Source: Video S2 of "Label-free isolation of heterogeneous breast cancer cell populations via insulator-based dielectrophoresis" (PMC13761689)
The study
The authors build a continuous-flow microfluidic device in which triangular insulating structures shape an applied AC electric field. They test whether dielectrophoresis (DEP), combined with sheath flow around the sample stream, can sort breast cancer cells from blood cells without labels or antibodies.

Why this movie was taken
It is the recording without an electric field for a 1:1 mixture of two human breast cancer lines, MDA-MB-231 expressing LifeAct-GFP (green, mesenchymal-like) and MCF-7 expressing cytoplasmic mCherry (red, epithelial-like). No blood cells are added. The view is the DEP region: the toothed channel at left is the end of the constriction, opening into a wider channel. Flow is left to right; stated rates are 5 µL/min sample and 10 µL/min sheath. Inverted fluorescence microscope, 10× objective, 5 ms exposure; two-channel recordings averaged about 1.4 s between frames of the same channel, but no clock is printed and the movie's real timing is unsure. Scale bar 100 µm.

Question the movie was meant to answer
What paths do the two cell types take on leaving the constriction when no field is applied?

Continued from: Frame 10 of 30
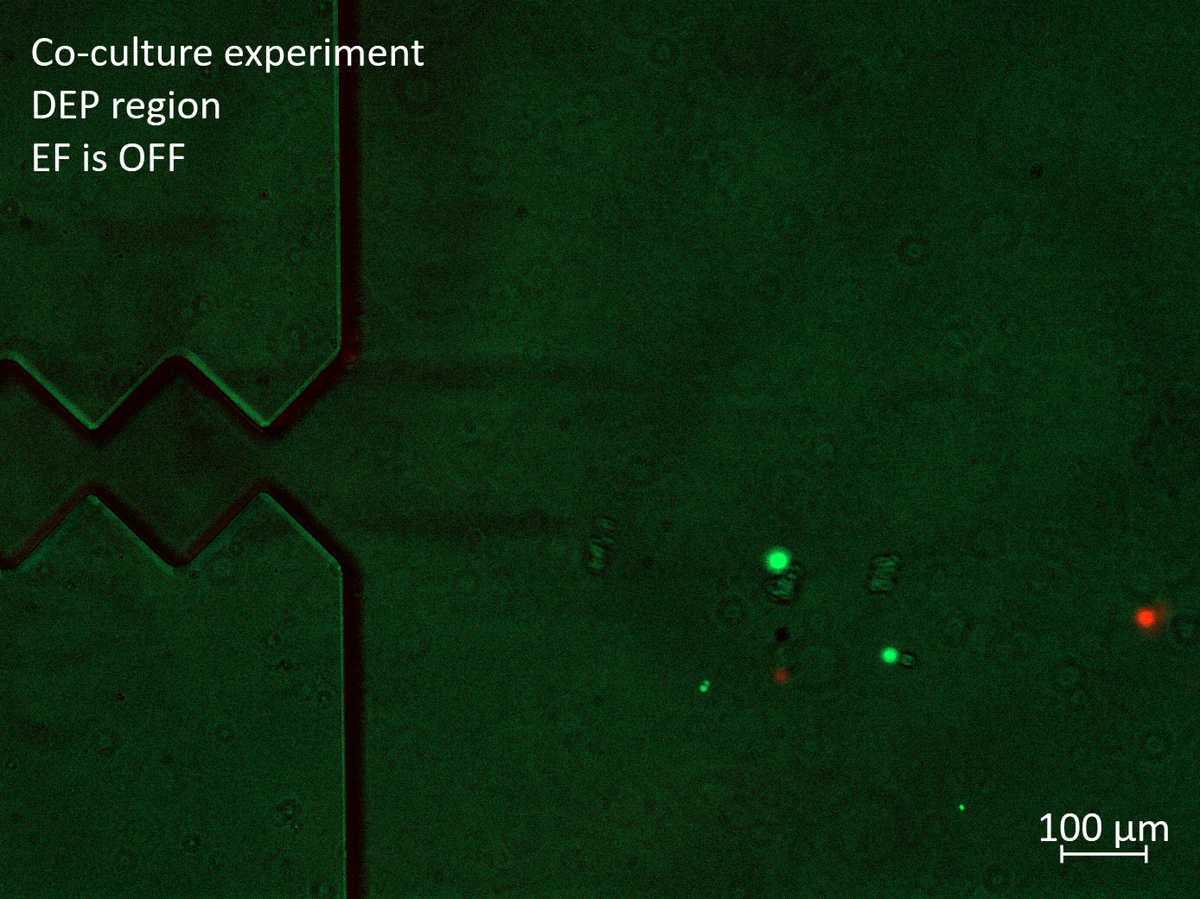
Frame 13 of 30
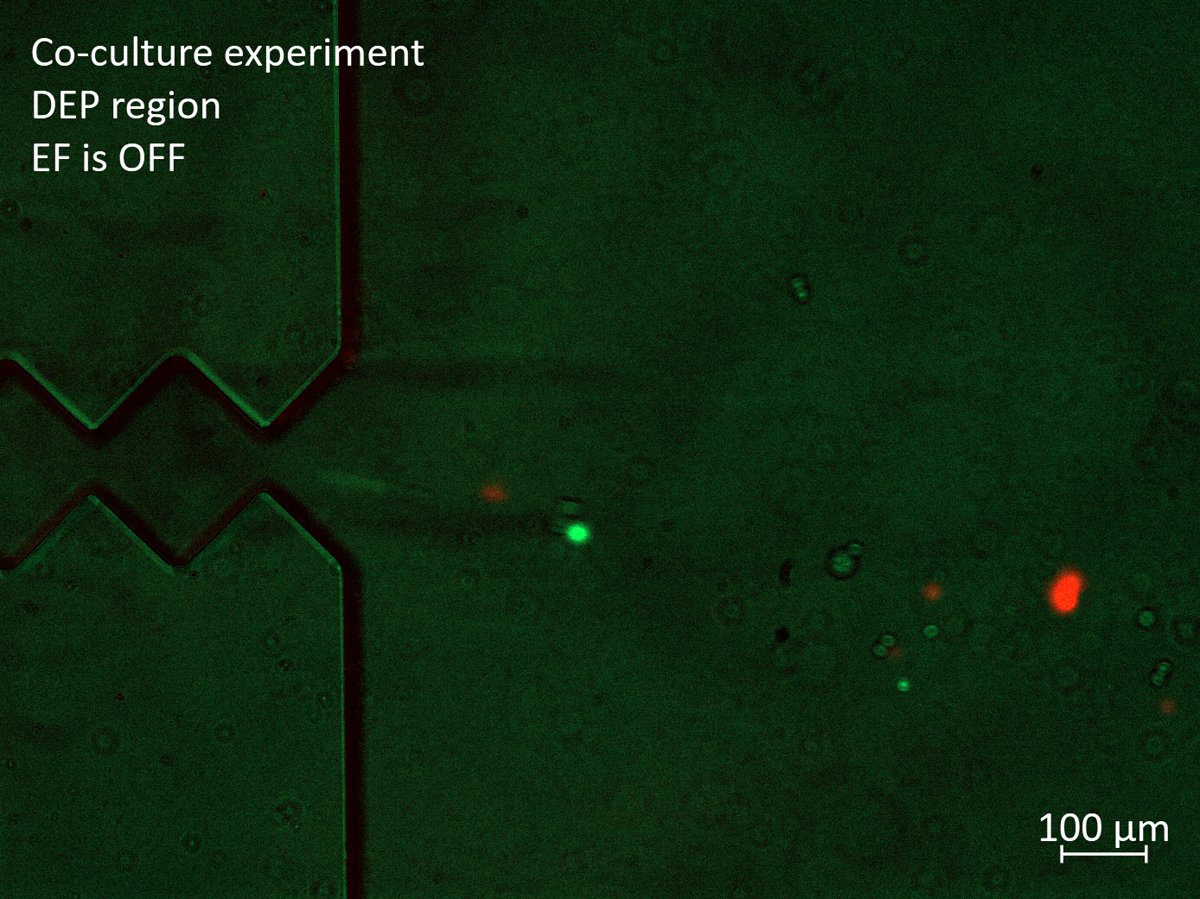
Flow alone sends both lines out along a shared, outward-bending path, and the cells slow as the channel widens. Just past the last teeth, a faint LifeAct-GFP cell, probably MDA-MB-231, is smeared over about 80 µm and tilts away from the axis, implying roughly 12 mm/s. Next comes a slightly elongated MCF-7 cell about 40 µm off-axis, then a bright MDA-MB-231 cell about 85 µm off, whose slight stretch suggests only 1–2 mm/s. At such speeds cells would cross most of the field in about a second, explaining the near-complete turnover between frames.

Farther downstream, a joined MCF-7 body of about 40 by 53 µm travels roughly 155 µm off-axis, level with a faint, smaller MCF-7 cell. It matches the earlier near-axis body in size, so size alone does not hold clusters on the axis.

A dim touching pair passes about 200 µm to the opposite side; its line is uncertain, but it shows that the off-axis bias is not absolute.

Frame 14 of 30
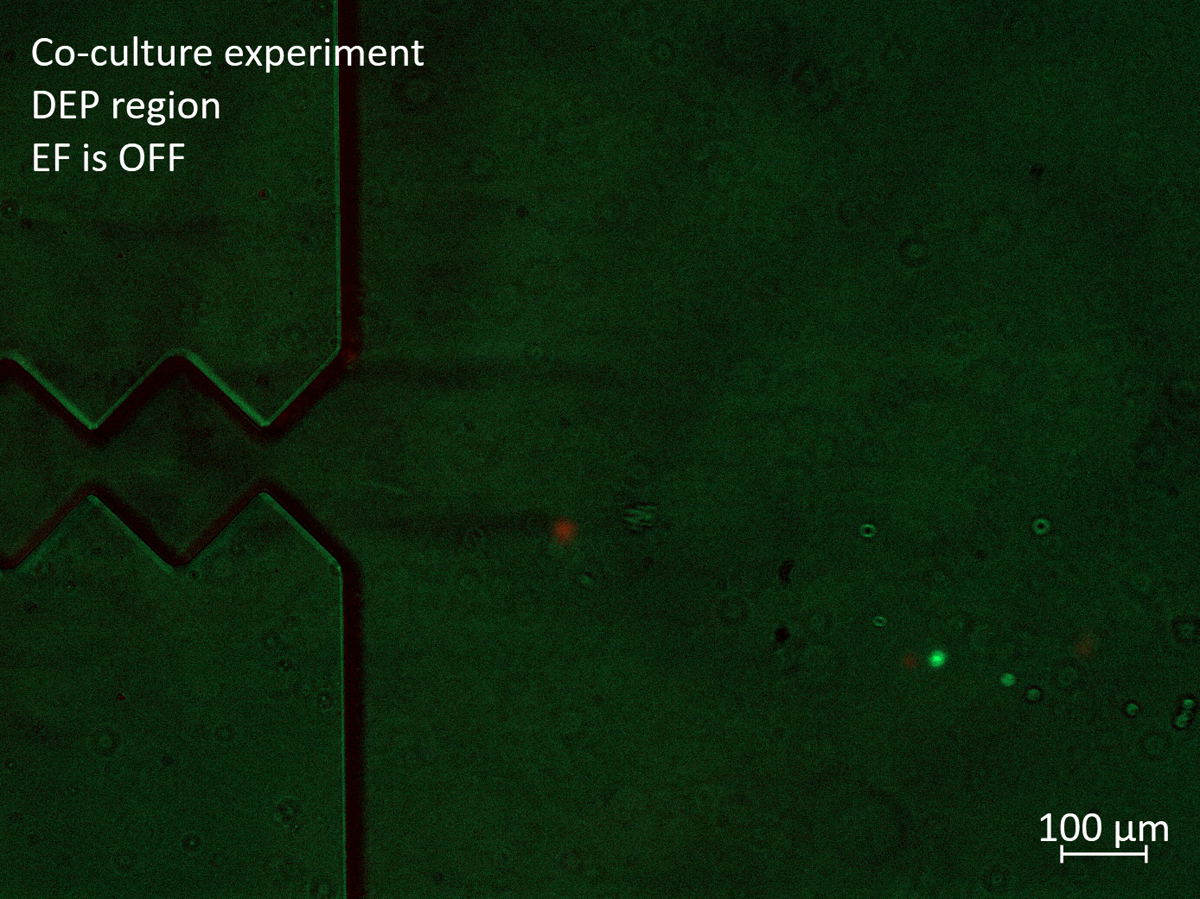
Flow alone puts an MCF-7 cell almost exactly where an MDA-MB-231 cell was one frame earlier, the closest match yet between the two lines. The mCherry-filled cell sits about 80 µm off the constriction's axis, within roughly 15 µm of the earlier LifeAct-GFP-bright cell's position. It is probably a new arrival, since the MCF-7 cell seen farther upstream before would have moved only about 95 µm, too little at these speeds. Inside the constriction, a dim GFP-positive streak about 140 µm long, probably MDA-MB-231, runs about 8–10 µm off-axis on the same side as earlier entering cells of both lines.

Farther downstream the lines also overlap: two MDA-MB-231 cells lie about 230 and 260 µm off-axis, and two faint, probably out-of-focus MCF-7 cells about 220 and 235 µm. One of these MCF-7 cells appears only about 30 µm from a bright MDA-MB-231 cell, but the channels are exposed at different moments, so this need not be a mixed pair.

Hollow rings at about 80 and 190 µm are probably cells at another depth seen by transmitted light, and cannot be assigned to a line.

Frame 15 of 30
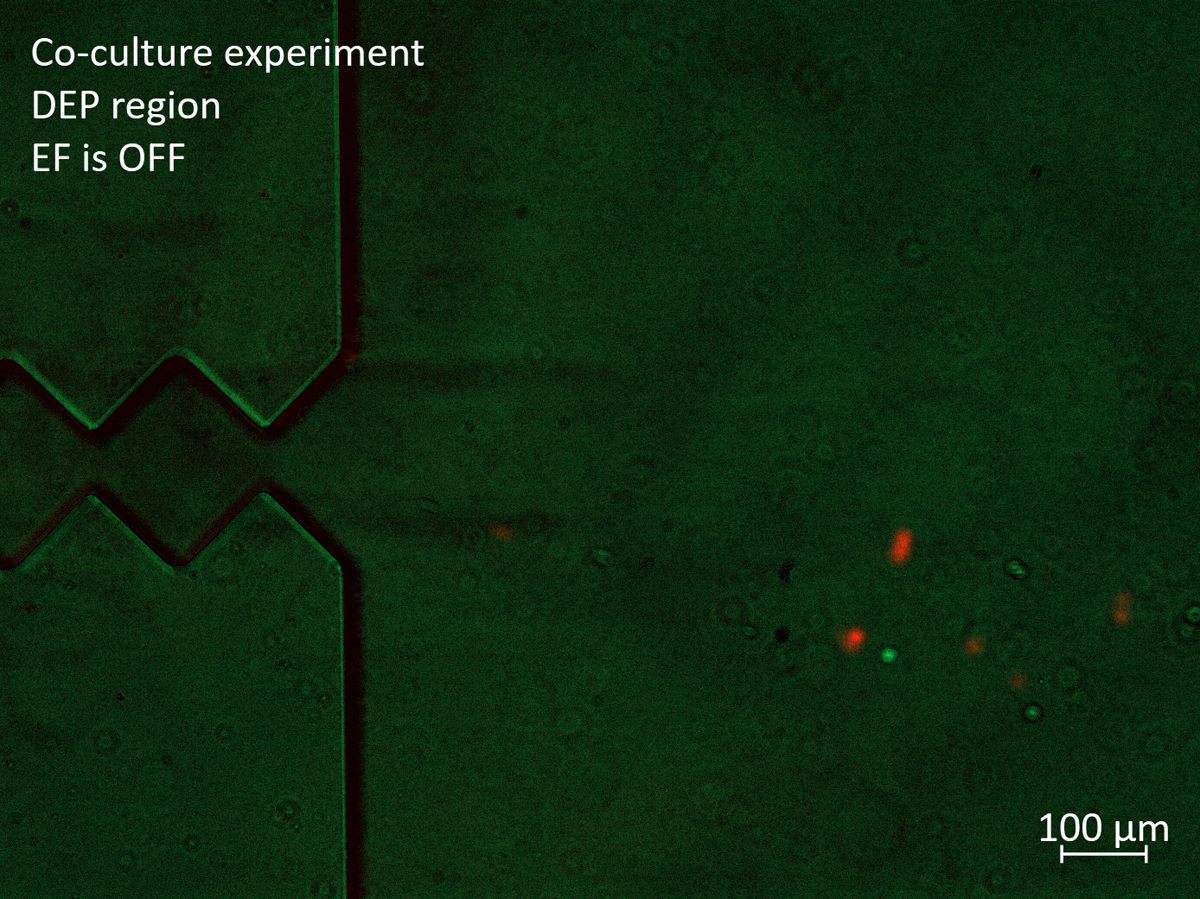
Flow alone now delivers a run of MCF-7 cells, reversing the earlier apparent excess of MDA-MB-231; with only a few cells per frame, this is probably chance rather than a real change in the mix. Six mCherry-positive bodies spread from about 80 to 260 µm off the constriction's axis, and the one bright LifeAct-GFP cell, probably MDA-MB-231, lies among them at about 230 µm. The lines still share lanes. The most upstream of these MCF-7 cells keeps the roughly 80 µm lane of the last one but lies behind it, so it must be a new arrival. A very faint mCherry streak, probably another MCF-7 cell, is just entering the visible constriction about 22 µm off-axis, on the usual side.

Two MCF-7 bodies are elongated across the flow, the brighter about 25 by 45 µm. Motion during exposure would smear them along the flow instead, so they are probably joined pairs. Flow slowing and spreading in a widening channel tends to turn elongated bodies crosswise, which may explain this orientation, though a pair caught while tumbling in shear could look the same.

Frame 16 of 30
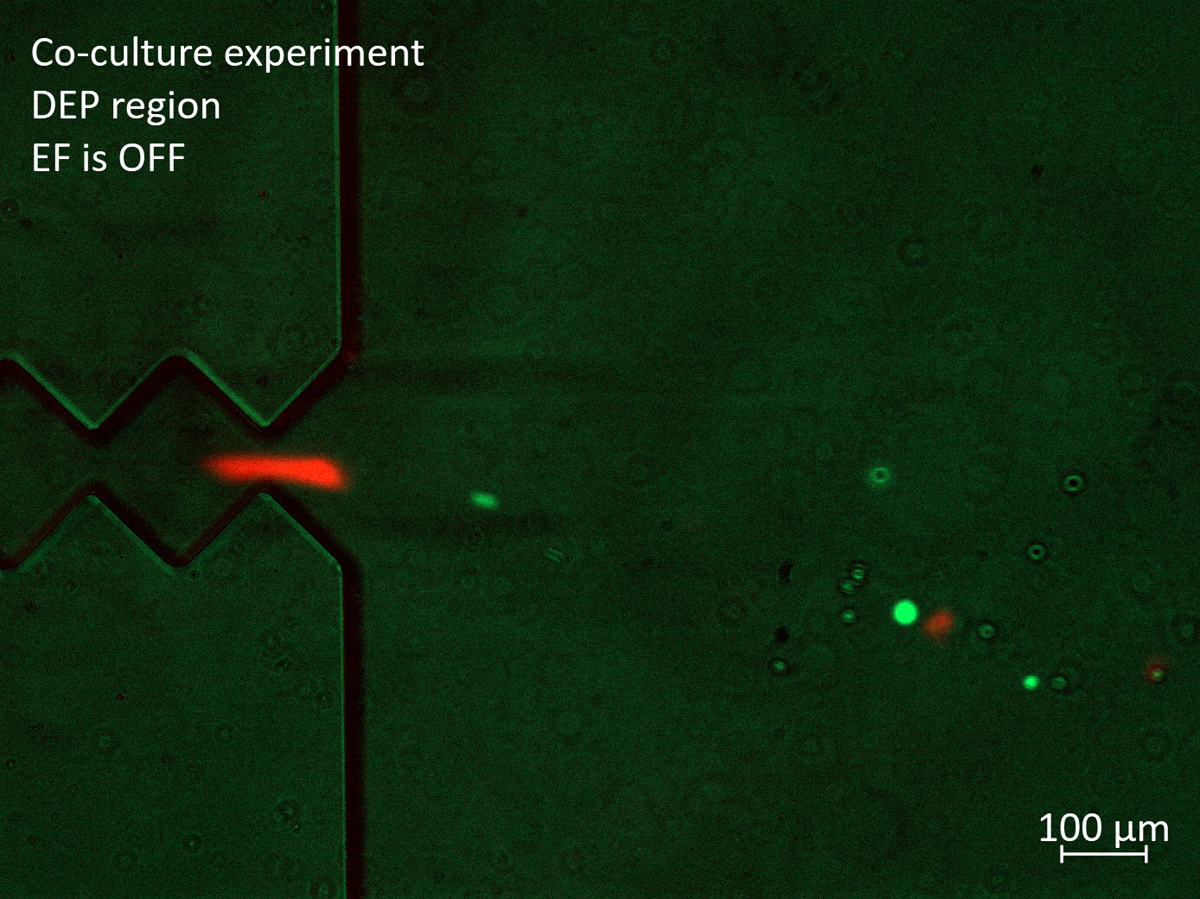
Flow alone carries an MCF-7 body through the last gap on nearly the course MDA-MB-231 took earlier, strengthening the case that both lines share an off-centre entry. The bright mCherry streak shifts from about 7 µm to 18 µm off the axis as it leaves, toward the side where most cells emerge. Its roughly 155 µm length and 30 µm width imply about 25 mm/s, similar to the dimmer streaks of both lines; it is probably one large cell, or a joined pair, in which case the speed is somewhat lower.

A LifeAct-GFP-bright MDA-MB-231 cell just beyond is only slightly stretched, suggesting about 3 mm/s, and lies about 47 µm off-axis as its streamline fans outward. Farther on the lines interleave again: two MDA-MB-231 cells at about 180 and 265 µm, two faint MCF-7 cells at about 195 and 250 µm. A GFP-positive ringed cell, probably an MDA-MB-231 cell out of focus, stays within about 20 µm of the axis, so this lane also remains open to that line without a field.

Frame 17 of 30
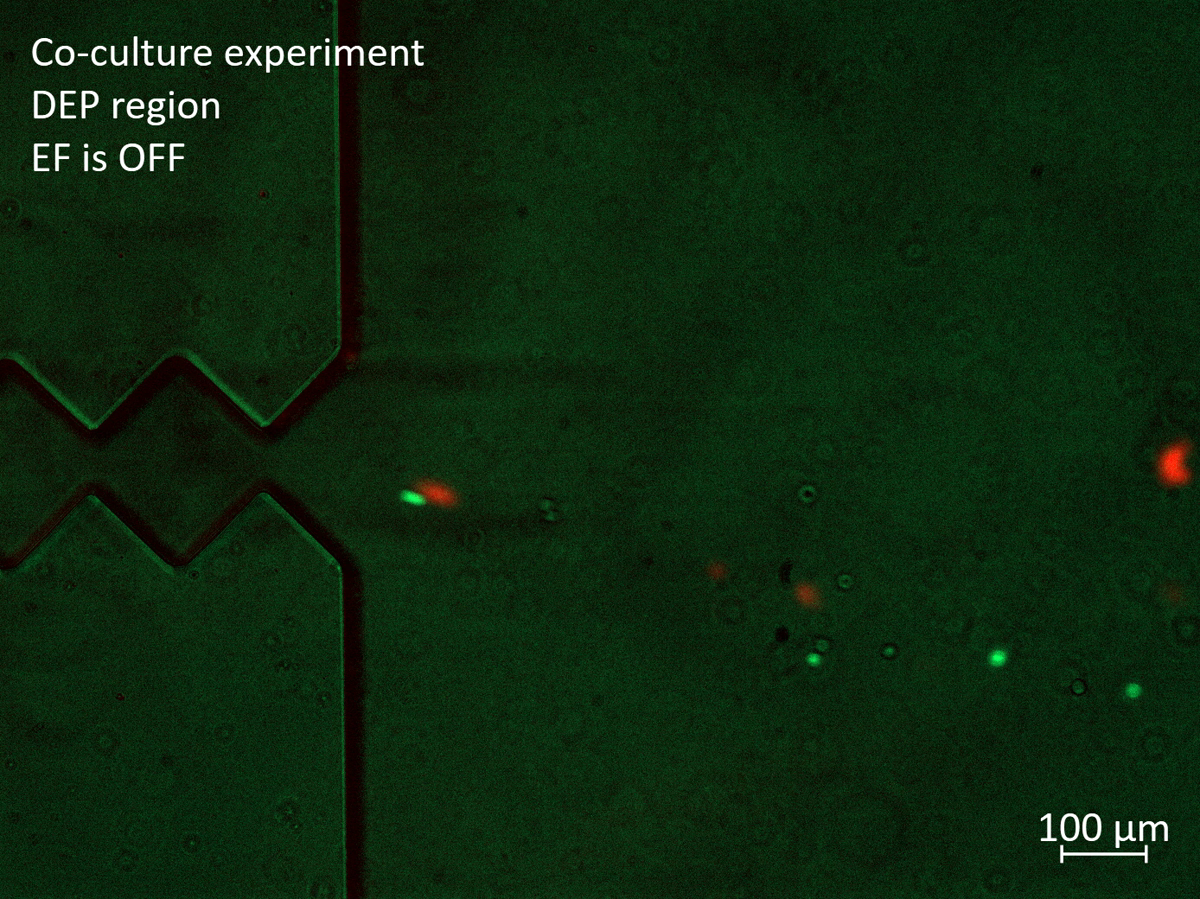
Flow alone brings an MCF-7 cell and an MDA-MB-231 cell out of the constriction in one lane, both about 40 µm off its axis and tilted outward along the bending streamline. Their stretch suggests roughly 3 mm/s each. They look joined, but the two channels are exposed at different moments, so at this speed the contact is probably chance, not adhesion between the lines.

Farther downstream the lines do not interleave this time. Three LifeAct-GFP-bright MDA-MB-231 cells lie about 230–265 µm off-axis, while three faint MCF-7 cells lie about 130–155 µm off. A notched MCF-7 body of about 39 by 53 µm, probably a cluster, lies almost on the axis. It is unlikely to be the last frame's streak, which was already veering outward.

Large MCF-7 bodies may therefore tend to stay nearer the axis, as their size would hold their centres farther from the teeth. Earlier off-axis clusters, and MCF-7 cells as far out as 260 µm, make that at most a loose bias.

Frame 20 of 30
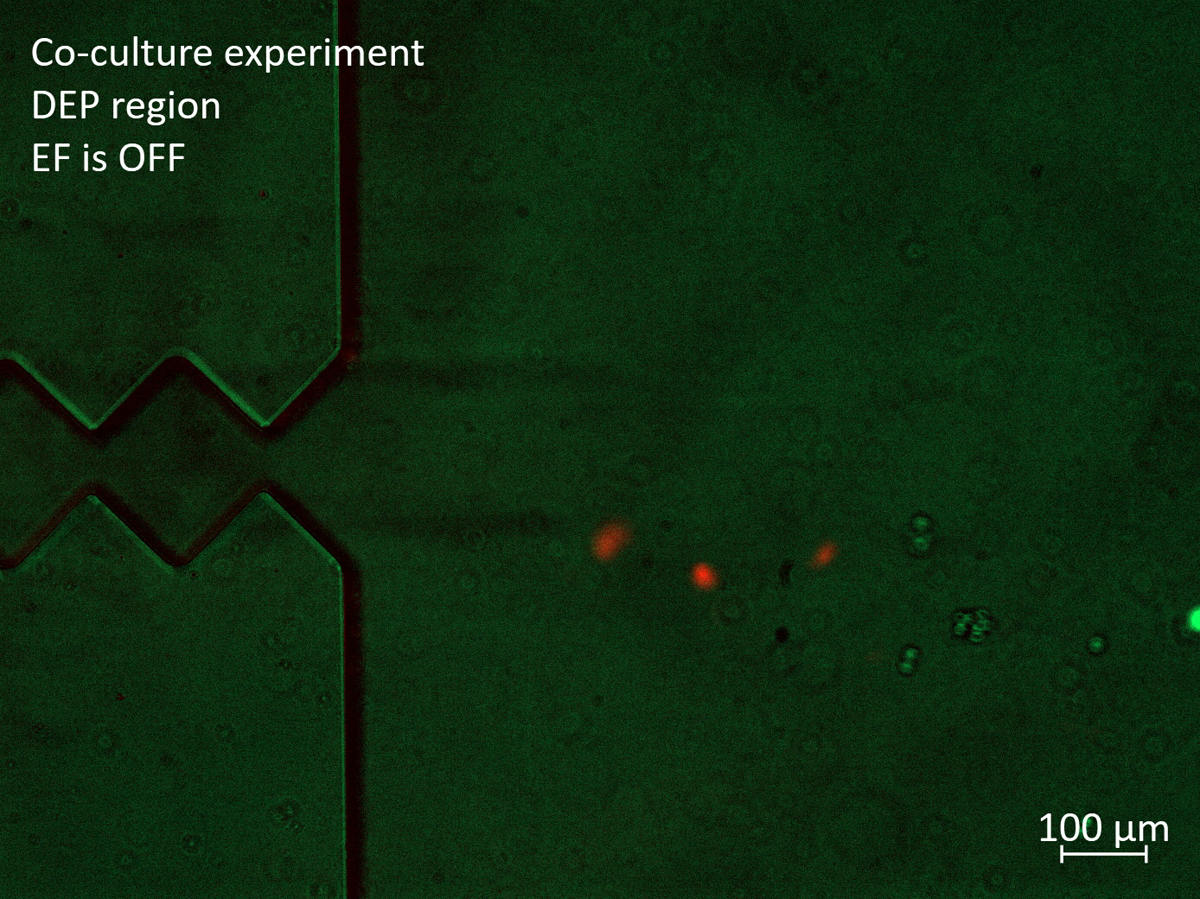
Flow alone brings another run of MCF-7 cells through, and the gap between the lines at the last note did not hold. A faint MCF-7 cell soon passed about 240 µm off-axis, as far out as a bright MDA-MB-231 cell in the same interval. Three mCherry-filled bodies now lie about 95–140 µm off-axis and a LifeAct-GFP-bright MDA-MB-231 cell about 190 µm off. That cell is much farther downstream, where the fan is wider, so this is not evidence of sorting.

Two MCF-7 bodies are elongated obliquely across their outward path, so they are probably joined or tumbling pairs rather than cells smeared by motion.

Two pairs and a clump of several small bodies, about 45 µm across, lack strong fluorescence. The clump could still be MCF-7: its mCherry would be recorded at another moment and appear elsewhere along the flow. Dim MDA-MB-231 is equally possible, so ringed clumps should stay out of the comparison.

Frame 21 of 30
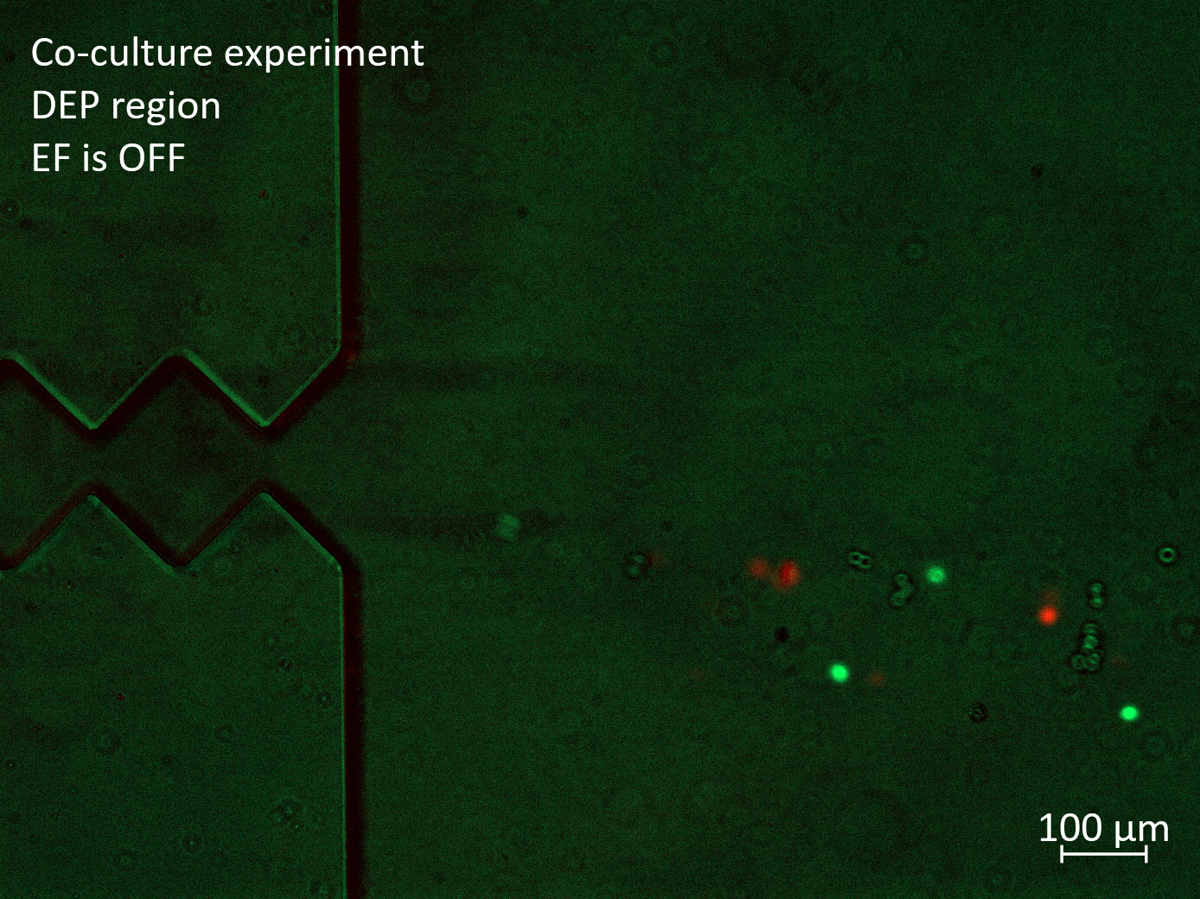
Flow alone brings another mixed set of cells through, and both lines again share inner and outer lanes. A moderately LifeAct-GFP-bright MDA-MB-231 cell and an MCF-7 body both lie about 130 µm off the constriction's axis. Farther out, a bright MDA-MB-231 cell at about 245 µm passes almost level with a faint, probably out-of-focus MCF-7 cell at about 250 µm. One MDA-MB-231 cell reaches about 290 µm, but far downstream, where the fan is wider.

The inner MCF-7 body overlaps one of the dark bodies I judged stuck beside the stream. It may be passing at another depth or caught on the debris; only staying there would show capture. A bright MCF-7 cell farther downstream has a blurred companion about 25 µm away, which could be a tilted pair or two cells overlapping in depth.

Several ringed groups remain unassigned, including a new one of about five bodies.

